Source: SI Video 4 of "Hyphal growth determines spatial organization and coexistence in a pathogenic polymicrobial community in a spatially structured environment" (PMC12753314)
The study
The authors grow Pseudomonas aeruginosa, Staphylococcus aureus and the fungus Candida albicans on flat agarose and in microfluidic chambers shaped after lung alveoli, and test how confinement affects where each species lives.

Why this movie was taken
It belongs to the two-species experiments, which examine what each member contributes. C. albicans is absent. The chamber holds S. aureus (SH1000, green, eGFP) and P. aeruginosa (PA01 background, blue, eCFP) with a spontaneous mexT frameshift; mexT-inactivating mutations are common in clinical isolates and affect virulence factors such as motility and pigment secretion. Fluorescence appears over greyscale brightfield. One square chamber is shown, 150 µm per side and about 8 µm deep, with one end open to a main channel and the other closed. Artificial sputum medium is perfused continuously at 37 °C. Imaging is hourly with a 40x objective; the printed clock runs from 00:00 to 23:00 hours. No scale bar is visible in the first and last frames.

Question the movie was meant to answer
How do the amount and position of each species in the chamber change over time when these two bacteria grow together?

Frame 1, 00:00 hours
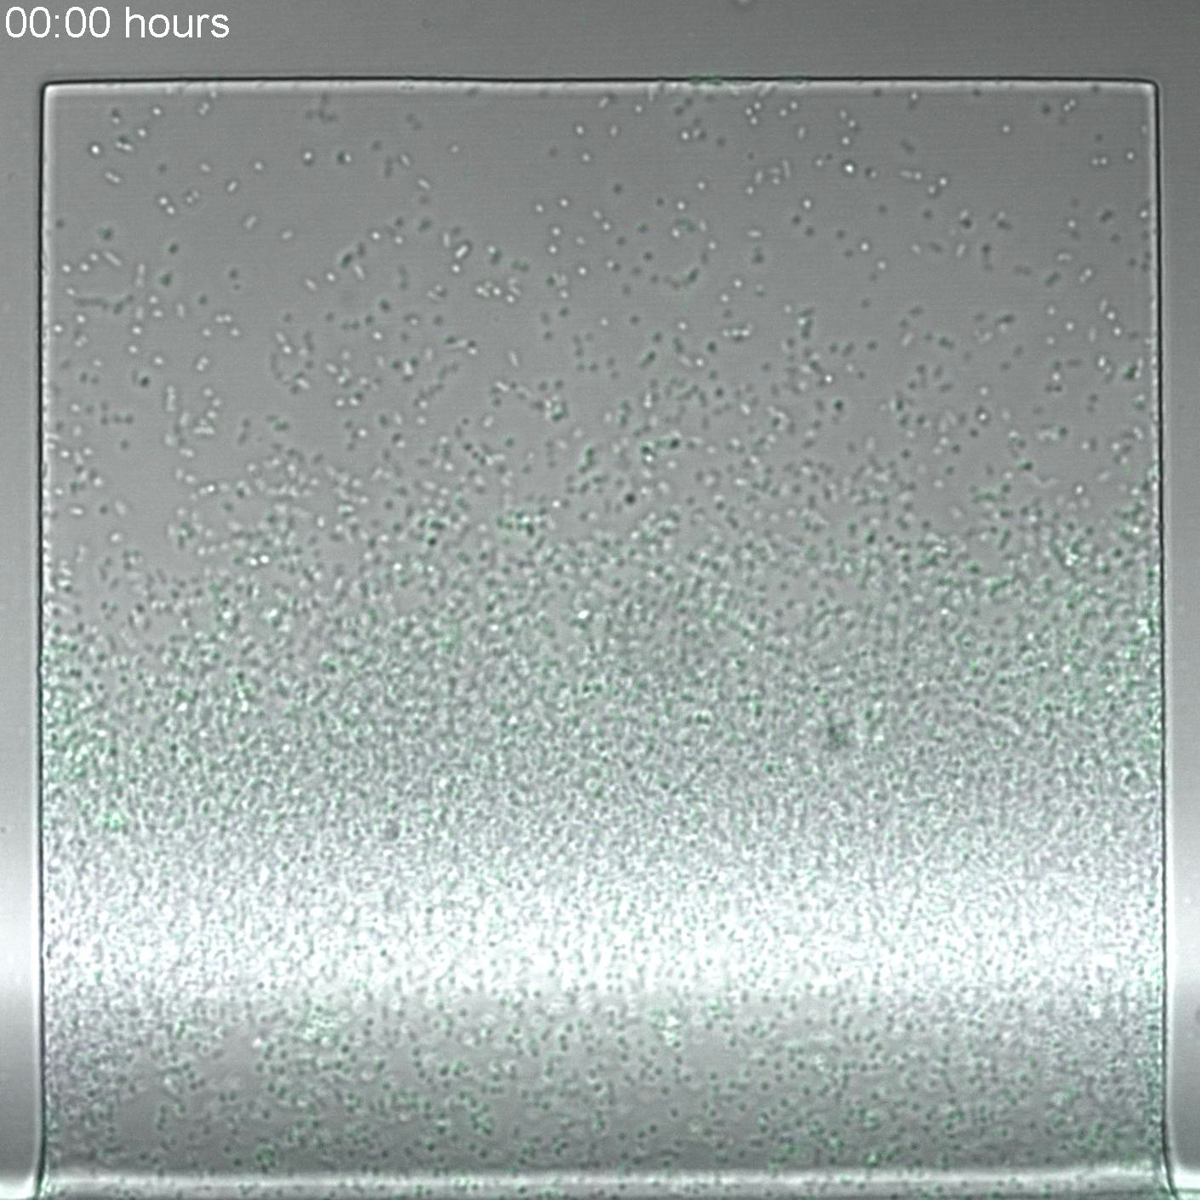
Two bacteria share a shallow dead-end pocket that imitates an alveolus. *S. aureus* is a non-motile coccus that grows in clusters; *P. aeruginosa* is a motile rod. Artificial sputum flows past the mouth, so nutrients probably reach the cells inside mainly by diffusion, while daughter cells can leave only through the mouth. Position therefore matters: a lineage near the closed end can push others out as it grows, whereas one near the mouth is better fed but easily lost. In other work, *P. aeruginosa* also harms *S. aureus* with respiratory inhibitors such as HQNO and with staphylolytic enzymes; the mexT mutation may alter this arsenal. The movie asks which species keeps the space, and where.

At the start the chamber is seeded but unsettled. Cells are packed through the half nearer the mouth, thin out just inside it, and lie scattered as single cells or short pairs near the closed end, a gradient that probably reflects loading. Weak eGFP marks *S. aureus* mainly in the crowded half and along the side walls. Short rods among the sparse cells are probably *P. aeruginosa*, but eCFP is not evident, so its share cannot be judged; the glare across the dense band also hampers counting there. Neither species has yet formed a distinct territory.

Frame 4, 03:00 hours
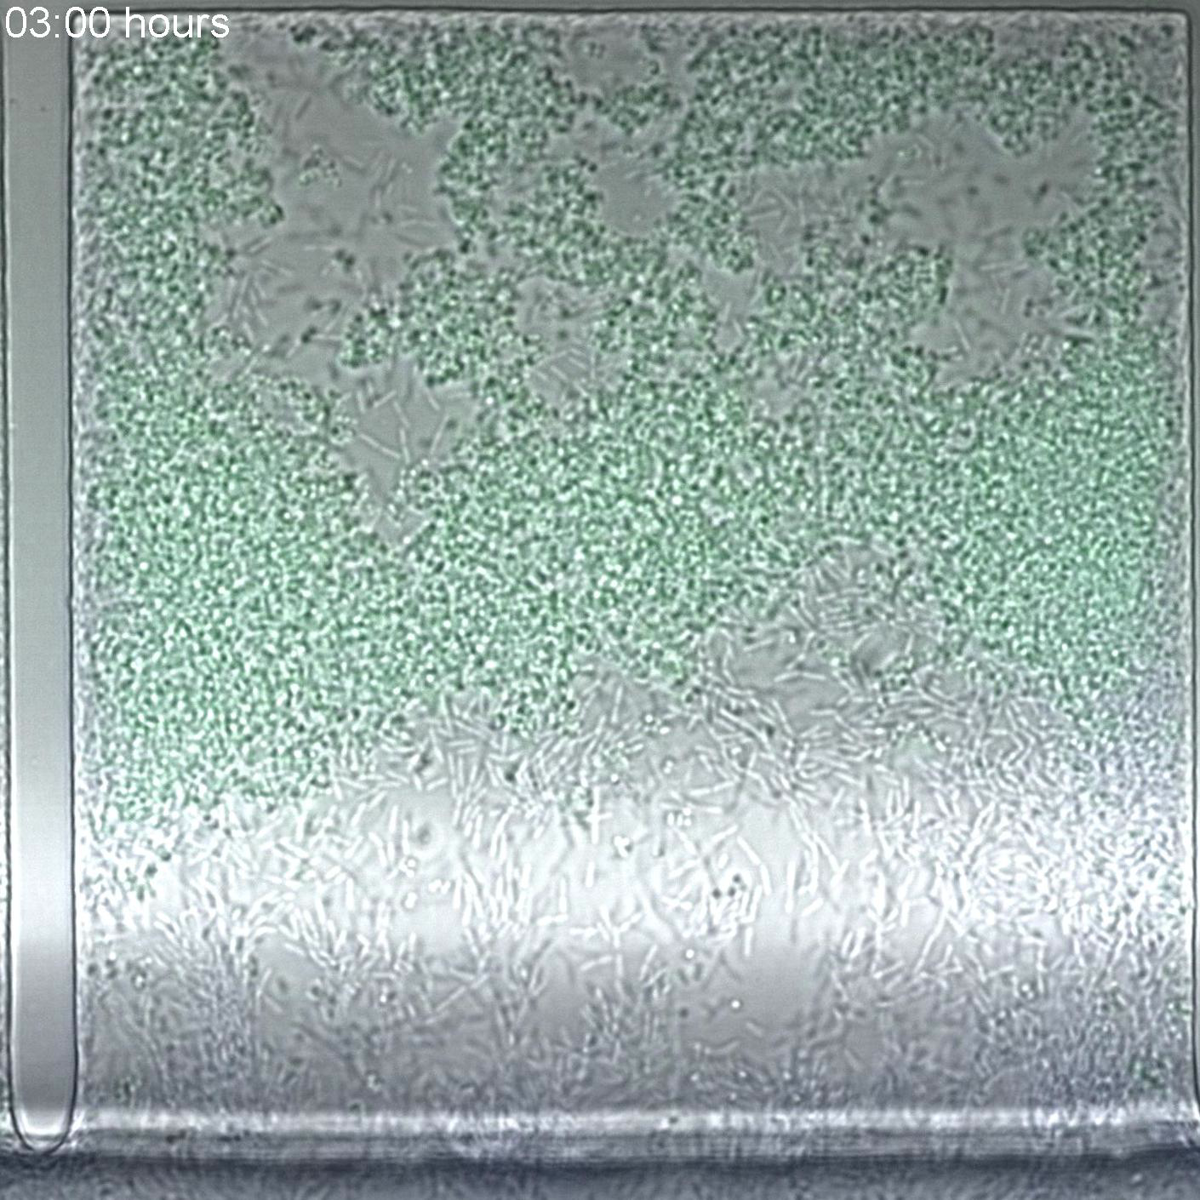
The mixed community has sorted into territories within three hours: *S. aureus* now fills most of the deeper part, while *P. aeruginosa* holds the zone next to the mouth. The two were still intermingled at one hour. By two hours the scattered cocci near the closed end had become small clumps, as expected when daughters stay attached, and by three hours these had merged into a nearly continuous eGFP-bright sheet. Most of this filling came in the last hour.

Rods remain in the gaps between clumps, which supports *P. aeruginosa* having been seeded there too; expanding clusters probably squeeze them into the remaining space. Near the mouth the rods are longer, consistent with rapid growth in fresh medium, and a faint eCFP haze has appeared there and along the side walls.

Few cocci remain at the mouth despite dense seeding. Washout or displacement by growing, motile rods is the likeliest cause; killing cannot be excluded, but the thriving sheet next door argues against widespread toxicity so far.

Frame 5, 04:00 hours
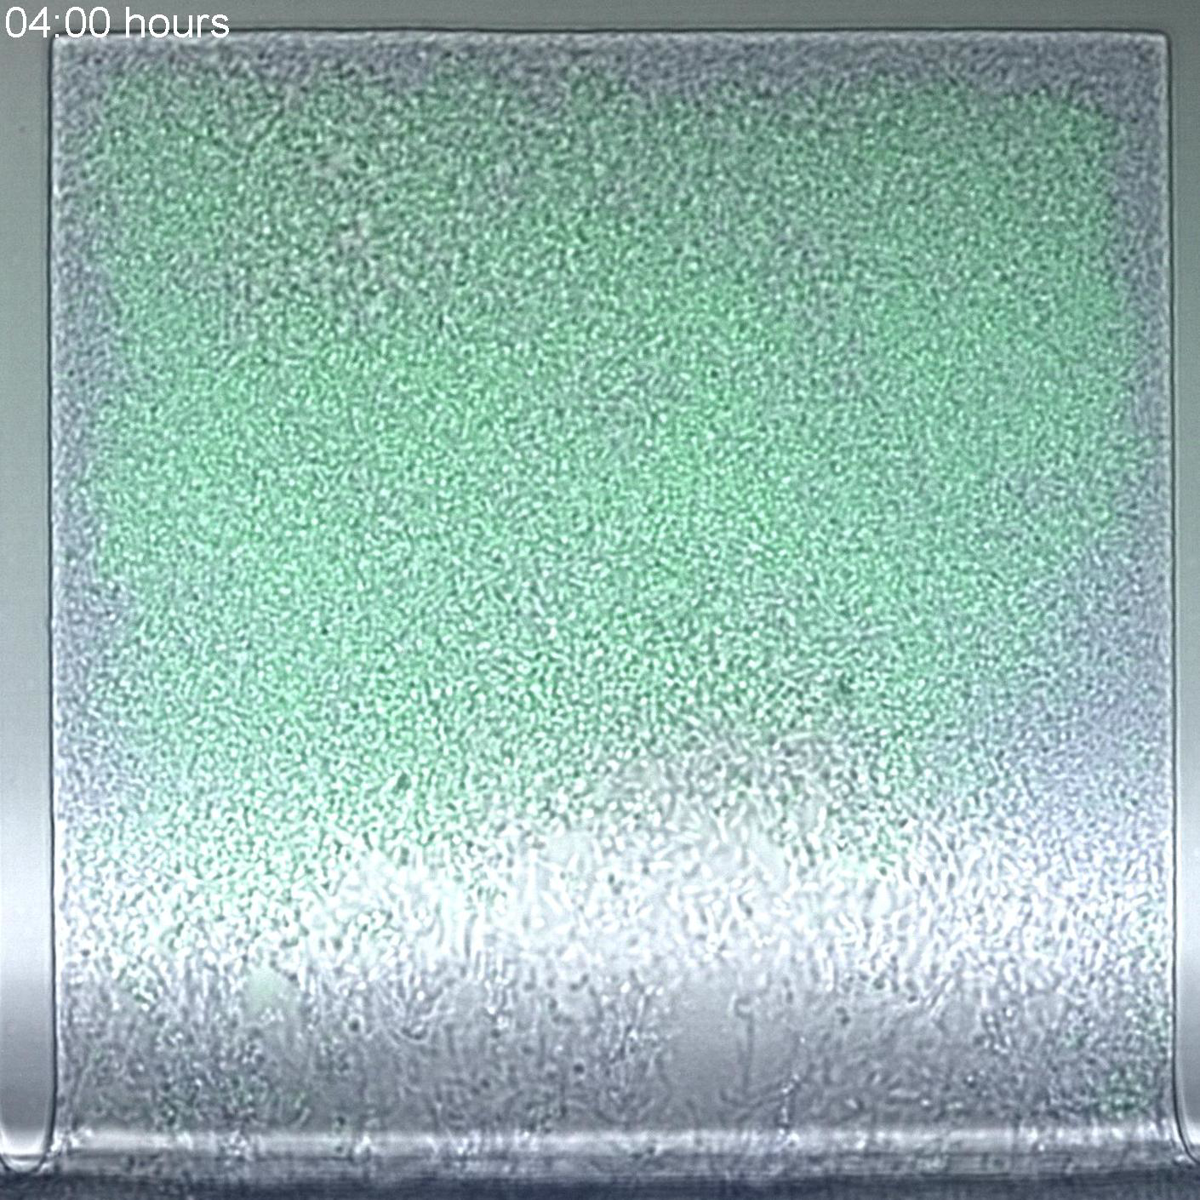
The chamber has reached confluence, so further growth must now push cells toward the mouth. *S. aureus* has closed nearly all the gaps near the closed end within an hour, and its eGFP is stronger, probably from deeper stacking. Where the largest gaps were, eGFP remains patchy, so some rods may be trapped there rather than expelled.

The *S. aureus* front has also moved mouthward, most clearly right of centre, covering the pocket where loose rods lay an hour ago. That fits pressure from dividing cocci behind it, with no sign of *P. aeruginosa* suppressing them yet.

*P. aeruginosa* is nevertheless gaining. A densely packed strip poor in eGFP, and so probably made of rods, now lines the closed end and both side walls. It is about 6 µm wide, widening to about 12 µm in a wedge on the right wall where cocci were dense before. Rods may have slipped along the walls or been squeezed there by the cocci; hourly frames cannot separate these. The strip is not where eCFP is concentrated, however: eCFP has risen across the deep chamber and is about as strong within the coccus sheet. Rods are therefore probably mixed through or layered with the cocci, although out-of-focus light blurs this signal. Near the mouth, rods are more crowded and look shorter, perhaps because many are tilted.

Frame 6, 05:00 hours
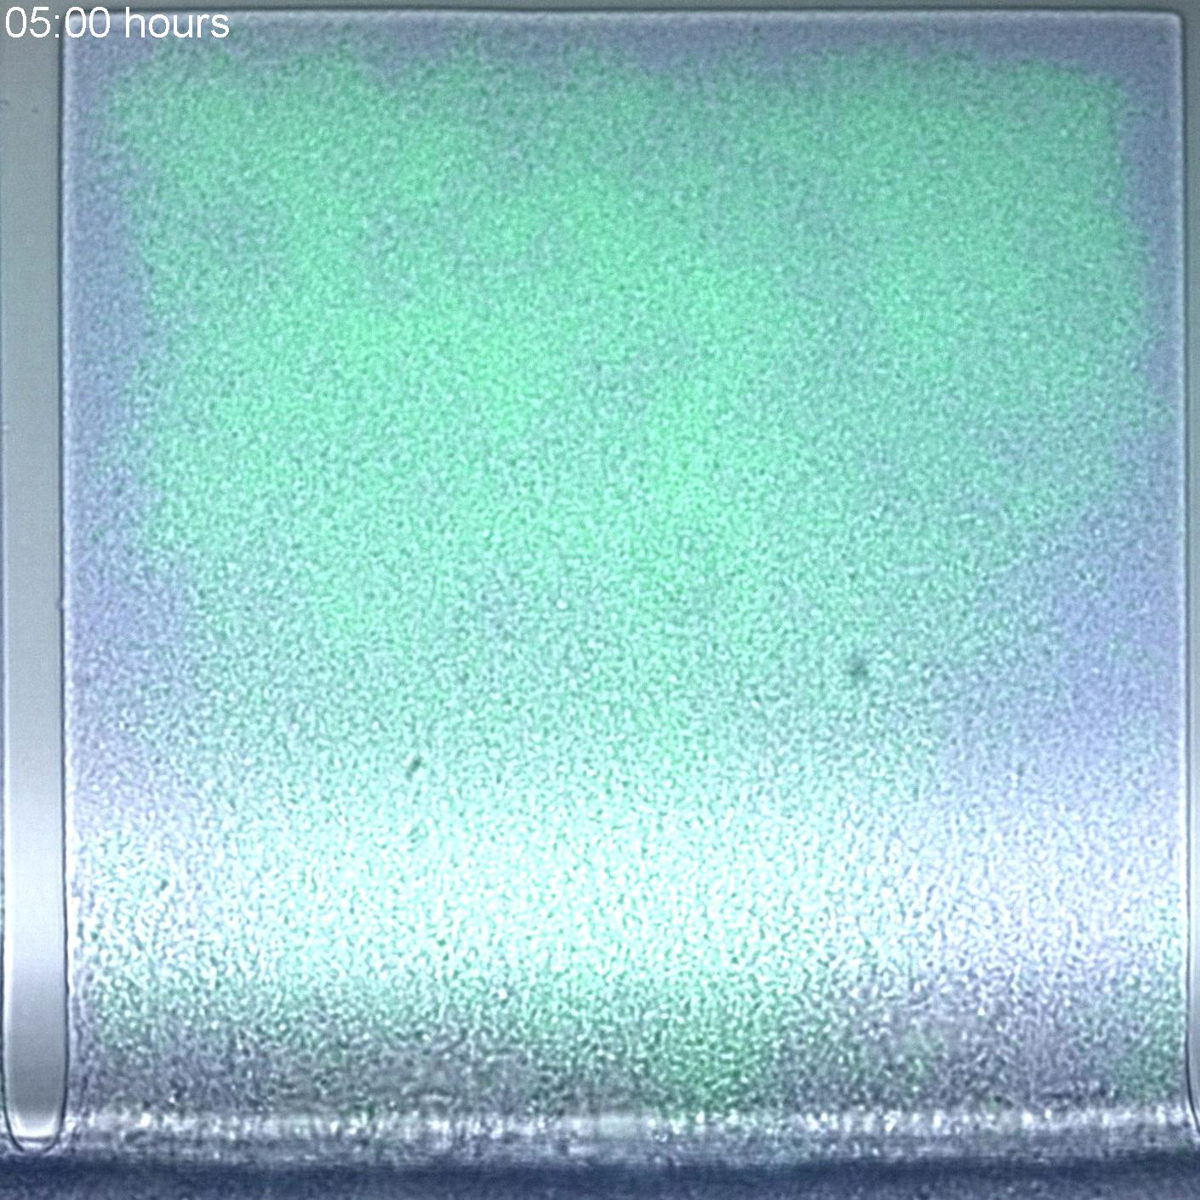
*S. aureus* now extends from near the closed end almost to the mouth, as expected if dividing cocci in a full chamber push their neighbours toward the only exit. Its eGFP front has crossed the central zone where long, loose rods lay an hour ago, and compact grains have replaced most of them. Some of those rods were probably expelled into the channel, but *P. aeruginosa* has not lost the mouth: eCFP there roughly doubled in the same hour. The two species probably now share that zone, with rods packed or tilted among the cocci. The former gaps deep in the sheet are also greener, though dull patches remain that could still hide trapped rods.

The coccus-poor margin persists against the advance. Along the left wall it has widened from about 6 to about 10 µm, and the right-hand wedge to nearly 20 µm, so cells growing at the walls are probably pressing the cocci inward. Cells lining the closed end and sides are also well placed to last, because the outflow does not push them out directly.

eCFP has about doubled everywhere, within the sheet as much as along the walls. That could reflect more rods, more reporter per cell, or a diffuse contribution, since *P. aeruginosa* can also secrete the cyan-fluorescing pigment pyoverdine. Both species are still gaining signal, giving no sign of mutual suppression.

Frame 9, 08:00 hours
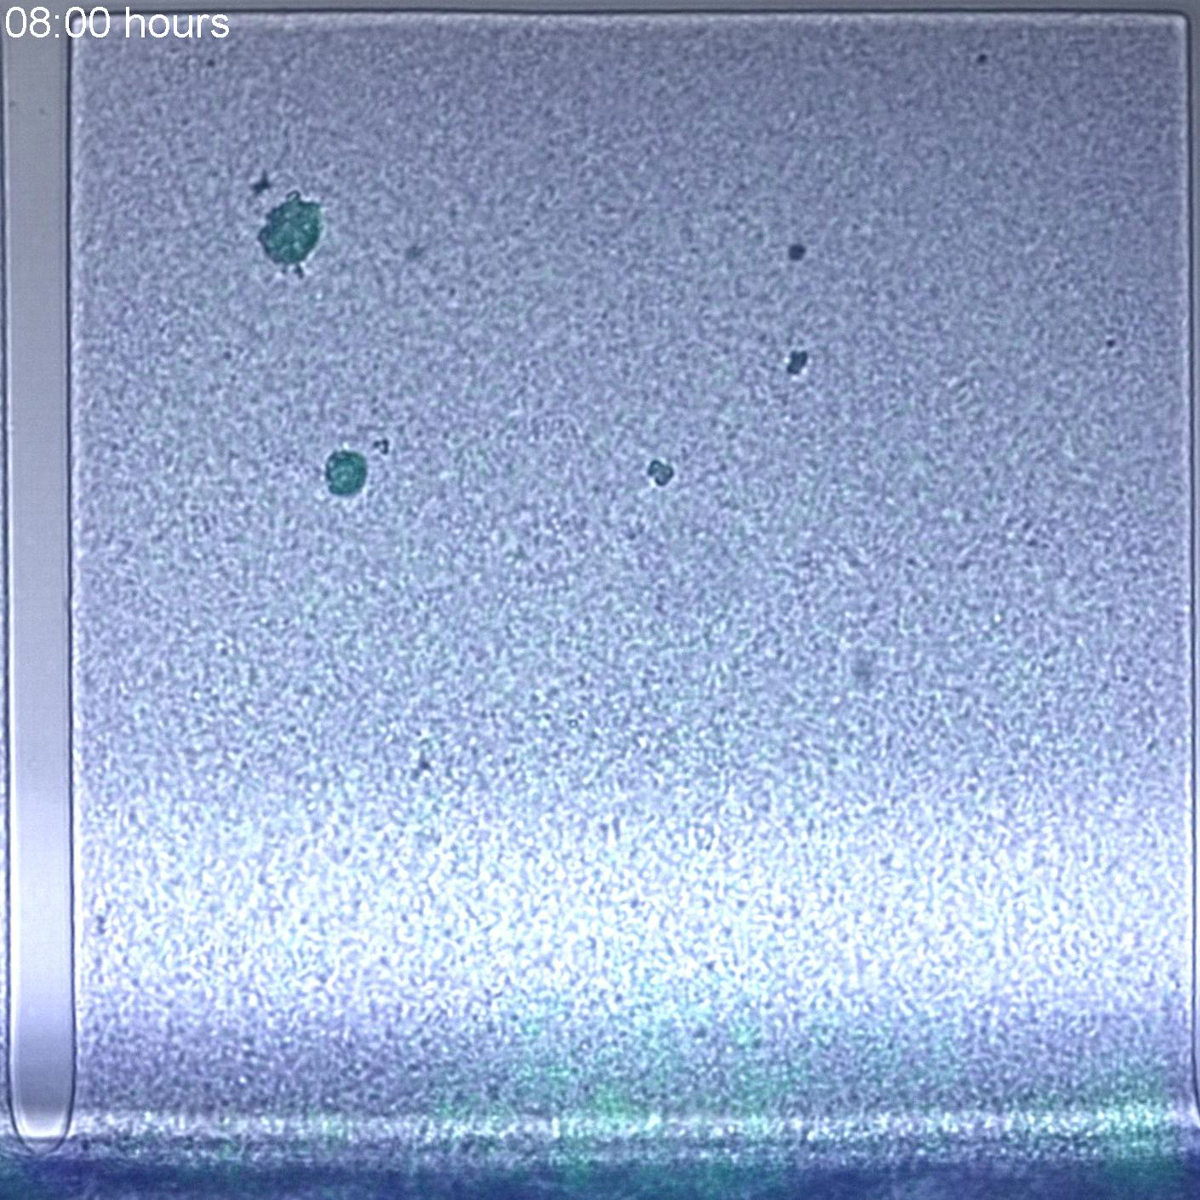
*P. aeruginosa* holds the chamber by eight hours because the *S. aureus* sheet collapsed, and export explains only part of that loss. At six hours cocci still filled a broad sheet and eCFP was strong everywhere. By seven hours eGFP had shrunk to two deep lobes joining in a central stream toward the mouth, and two compact clumps had moved mouthward by about 10 and 30 µm. That fits growth along the closed end and walls squeezing cocci inward and out.

The next hour was different. The lobes lost more than four-fifths of their eGFP, yet the clumps moved back toward the closed end by about 3 and 11 µm, so those cocci were not simply carried away. Deep eCFP also fell, by about 40% since six hours, while staying steady in the channel, and the packing became coarser. The deep population therefore probably thinned, which would let the clumps sink back. Lysis or dispersal by infiltrating rods is likely; in other work *P. aeruginosa* invades and disrupts *S. aureus* colonies and its LasA enzyme lyses the cells [PMC11389416]. Oxygen loss could dim both reporters, but the clumps still glow.

Those sharp-edged clumps, probably aggregated *S. aureus*, appeared at six hours and grew from about 5 to 8 µm (the larger) while the sheet vanished, by division or by gathering loose cocci. Faint eGFP otherwise remains mainly at the mouth.

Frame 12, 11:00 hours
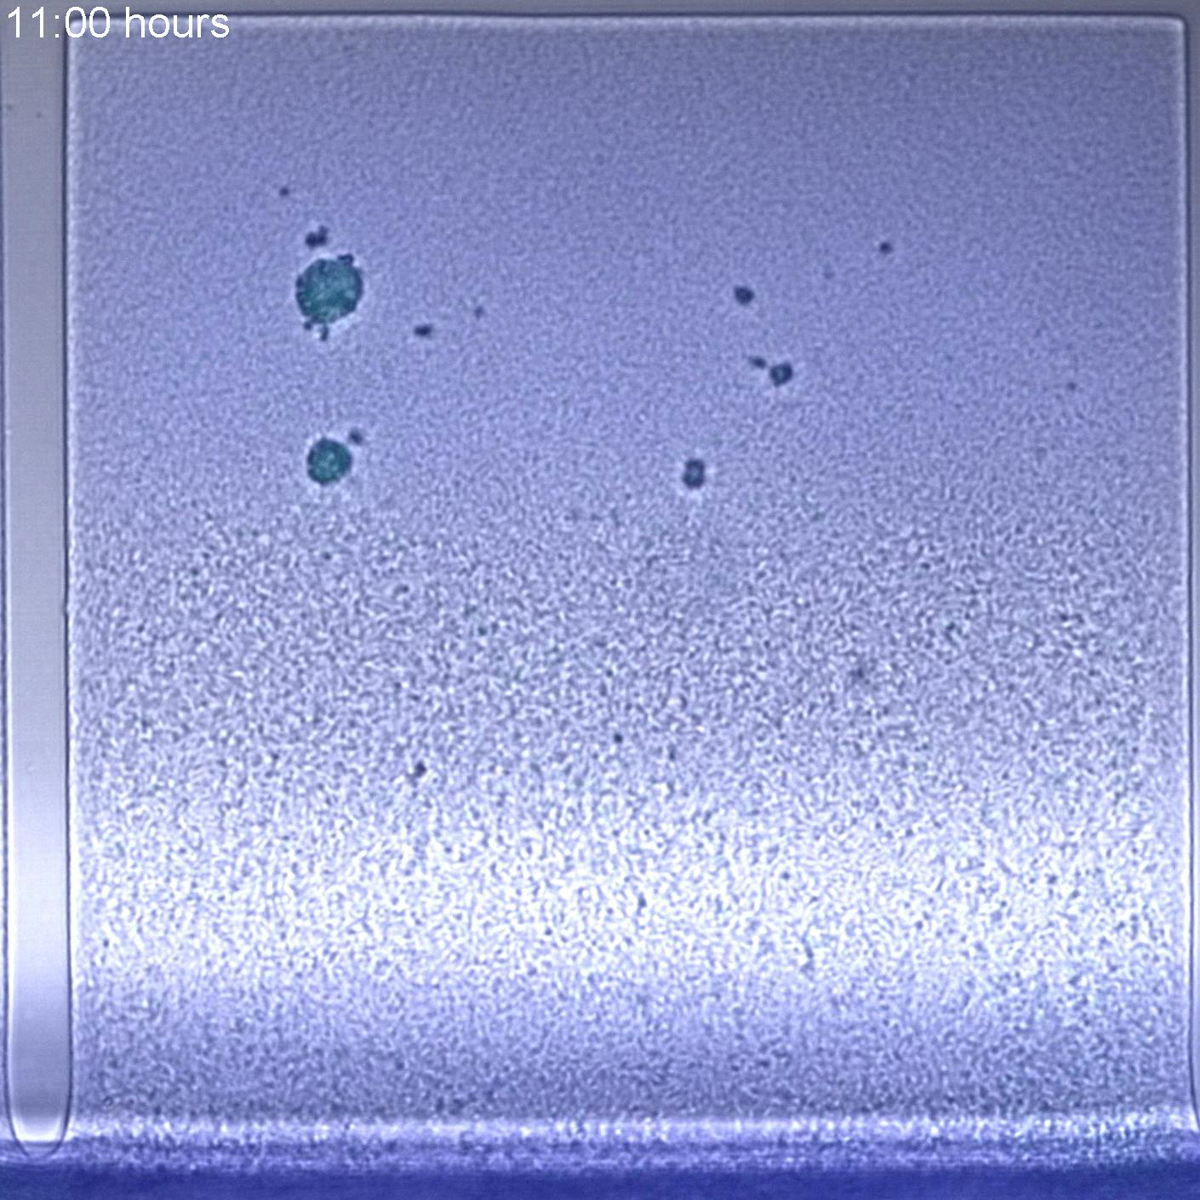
*P. aeruginosa* has completed its takeover and is now refilling the thinned chamber from the closed end. The last dispersed eGFP, concentrated at the mouth, dwindled each hour and is essentially gone by eleven hours, as expected if the remaining loose cocci washed out. eCFP rose by about a third near the closed end but hardly changed at mid-depth, so the recovery is mainly deep.

That deep zone has become finely textured, starting near the closed end at ten hours and reaching about 60 µm in by eleven, while cells toward the mouth remain coarse-grained. Rods there are probably packed more tightly, standing upright, or smaller from starvation; a focus shift may contribute, but the difference within one frame suggests a real zonation.

Compact clumps keep their weak eGFP but hardly grow, reaching about 9 µm, so *S. aureus* survives there at best as a stalled remnant. They also trace the flow. In the last two hours a particle near the closed end moved mouthward by about 25 µm, and the largest clump followed by about 8 µm in the last hour, once fine packing surrounded it. Mid-depth clumps barely advanced. Growth at the closed end is therefore probably taken up first by compaction of the loose population ahead, rather than driving outflow along the whole chamber.

